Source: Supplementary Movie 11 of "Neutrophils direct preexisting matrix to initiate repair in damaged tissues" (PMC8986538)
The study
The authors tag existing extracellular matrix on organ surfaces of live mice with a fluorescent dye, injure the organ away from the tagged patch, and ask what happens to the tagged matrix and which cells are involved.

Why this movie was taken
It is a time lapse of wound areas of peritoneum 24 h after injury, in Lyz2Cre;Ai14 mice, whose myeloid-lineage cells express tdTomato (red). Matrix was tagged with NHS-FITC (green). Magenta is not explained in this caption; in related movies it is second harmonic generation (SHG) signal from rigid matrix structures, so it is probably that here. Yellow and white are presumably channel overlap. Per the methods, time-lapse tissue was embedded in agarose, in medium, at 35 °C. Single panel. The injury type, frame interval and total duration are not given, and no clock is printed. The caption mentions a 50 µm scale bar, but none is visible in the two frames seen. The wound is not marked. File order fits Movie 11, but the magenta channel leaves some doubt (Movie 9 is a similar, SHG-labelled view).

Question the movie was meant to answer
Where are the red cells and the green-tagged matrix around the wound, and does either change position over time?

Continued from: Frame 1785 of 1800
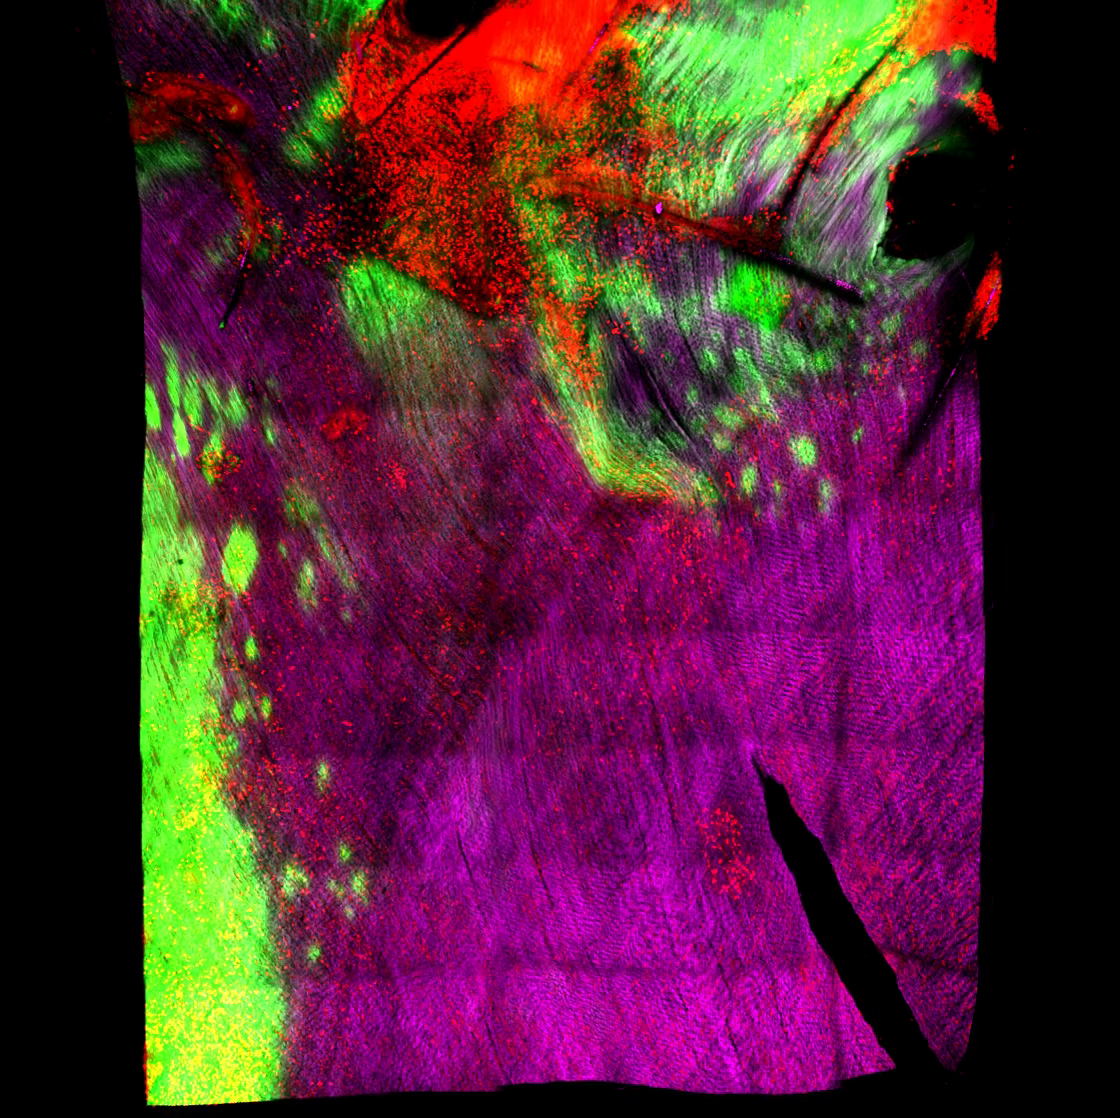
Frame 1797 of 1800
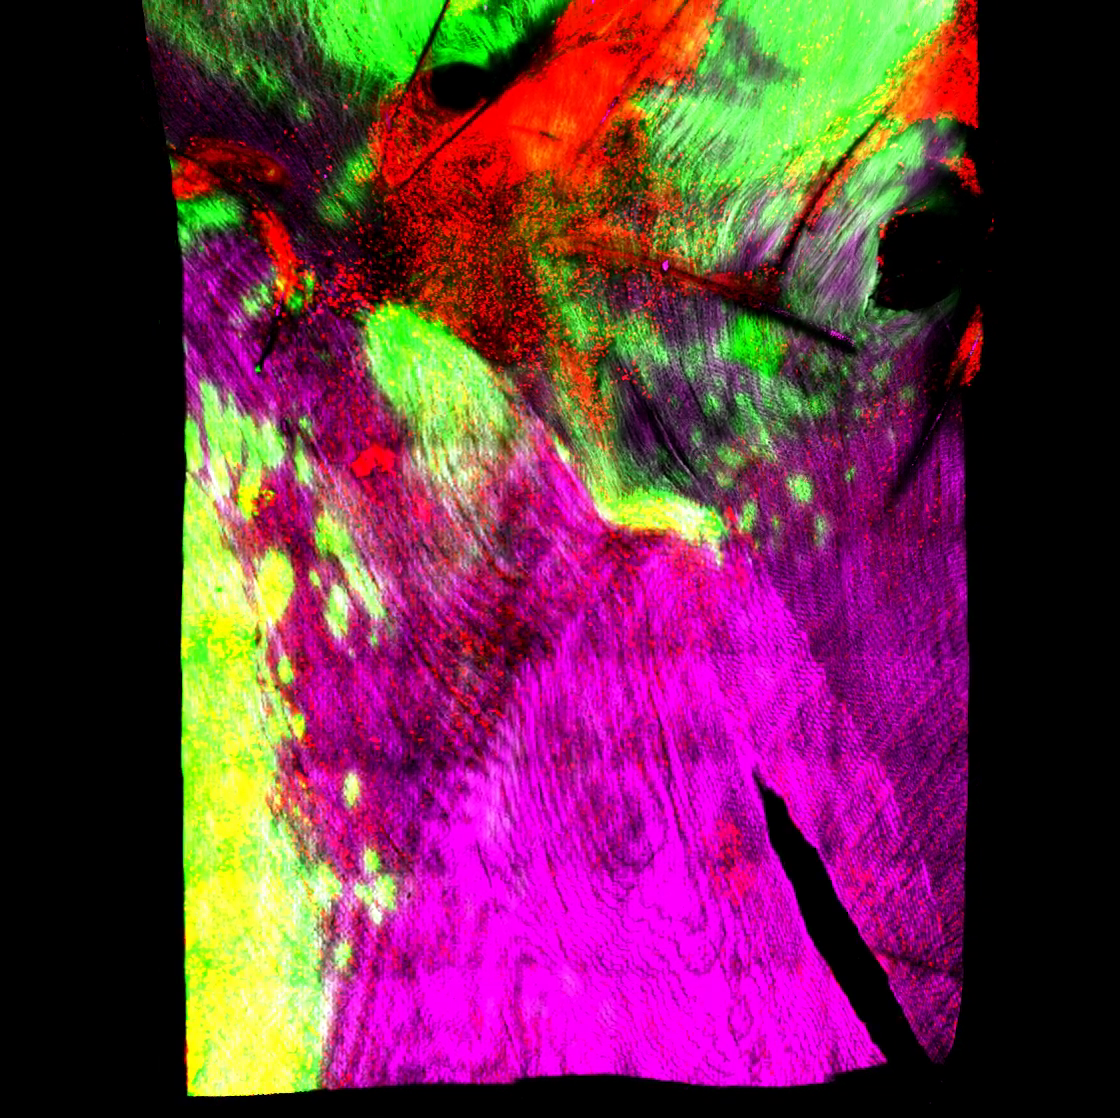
The myeloid cells and tagged matrix end as they began, with no resolvable movement: islands, bent band, oval cluster and slit draw together only as the view recedes. The FITC, tdTomato and SHG signals jump abruptly in sharp-edged wedges that spread over the specimen, so the stronger tdTomato–FITC overlap on the flank sheet is a display change, not sudden uptake or new collagen.

Raised display does reveal weak tag. The upper islands nearly join the flank sheet, and the patch beside the dense mass fades along its fibres into neighbouring tissue. That modestly favours bright peaks in unevenly labelled matrix over detached, transported pieces, though blurring could merge them and the lower islands stay separate.

One oblique line still separates weak from strong SHG, with differently angled fibres and more myeloid cells on the weak side. This is probably a tissue-layer boundary or fold. The movie therefore maps contact between cells and matrix at 24 h, but leaves transport untested.

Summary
Injured peritoneum recruits myeloid cells onto and into its collagen-rich connective tissue. At 24 h, Lyz2-lineage tdTomato cells form a large infiltrate of tightly packed, mostly rounded cells (frames 453, 905). It loosens in places into separate, often elongated cells, and alternates with fibrous sheets of FITC-tagged matrix. Part of its field lacks both FITC and probable SHG, even between cells, and ends sharply against crimped, tagged collagen. The camera passes this boundary twice (frames 453, 1117), and it is the best wound-bed candidate. Elsewhere, collagen seems largely intact: tag follows crimped fibres (frame 1345), and myeloid cells crowd along a bent FITC band but also spread over untagged collagen (frames 1345–1573). A second accumulation lies on the distant flank sheet.

The cells and matrix did not rearrange. Once the zoom is matched, near-opening and near-closing views agree to well under a cell width, and tdTomato cells fit as closely as the collagen. Brightness jumps were display changes. With no clock or scale bar, this is almost certainly a tour of one recorded volume. Two other files of this study do carry a clock and scale bar, including the one listed as Movie 9, so the captions are probably shifted and the time-lapse caption belongs elsewhere. Studies of other wounds suggest neutrophils, monocytes and macrophages contribute, but this reporter cannot separate them.

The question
The movie answers the question partly. It answers location well: myeloid cells mass between FITC-tagged sheets, crowd some matrix edges, lie over tagged islands and also occupy untagged collagen (frames 1, 453, 905, 1345, 1573). The wound itself is unmarked, so "around the wound" remains an inference. Position change is not answered: opening and closing views match, and the shifts between them fit camera travel. Because tissue time probably did not advance, this is not evidence that cells or matrix are stationary. Neutrophils in infected mouse skin crawl at about 8 µm/min [PMC2645696], and in the study's clocked 10 min recording the labelled tissue drifts by roughly 80 µm and cells change spacing, so real time should leave a visible trace. Overlap of tdTomato and FITC does not establish uptake or carrying, since cells stacked over matrix would look similar.

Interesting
1. FITC islands share the crimp of surrounding collagen (frame 1345). They may be collagen labelled in place rather than transported pieces; moderately confident. Imaging the same islands immediately after tagging and again at 24 h, with uninjured controls, would test this.

2. Near the infiltrate, a FITC band bends sharply, its fibres are straighter than neighbouring crimped collagen, and elongated myeloid cells line it (frame 1345). It may be under tension and guide cells, but a mounting fold could look similar; low confidence. Laser-cutting the band and measuring recoil would test tension; live tracking would test guidance, and myeloid depletion whether these cells generate the pull.

3. Two discrete myeloid clusters lie outside the main infiltrate: an oval one beside a clean-edged tissue gap (frames 1, 1757), and a round, lobed one on a FITC island, reached by a thin line of cells (between frames 273 and 453). Either could be a resident immune cluster, since fat-associated clusters on other serous surfaces hold myeloid cells [PMC5174133], or a recruitment site around a vessel. The clusters are clear, their identity uncertain. Uninjured controls, plus staining for neutrophils, macrophages, B cells and vessels, would help distinguish these.

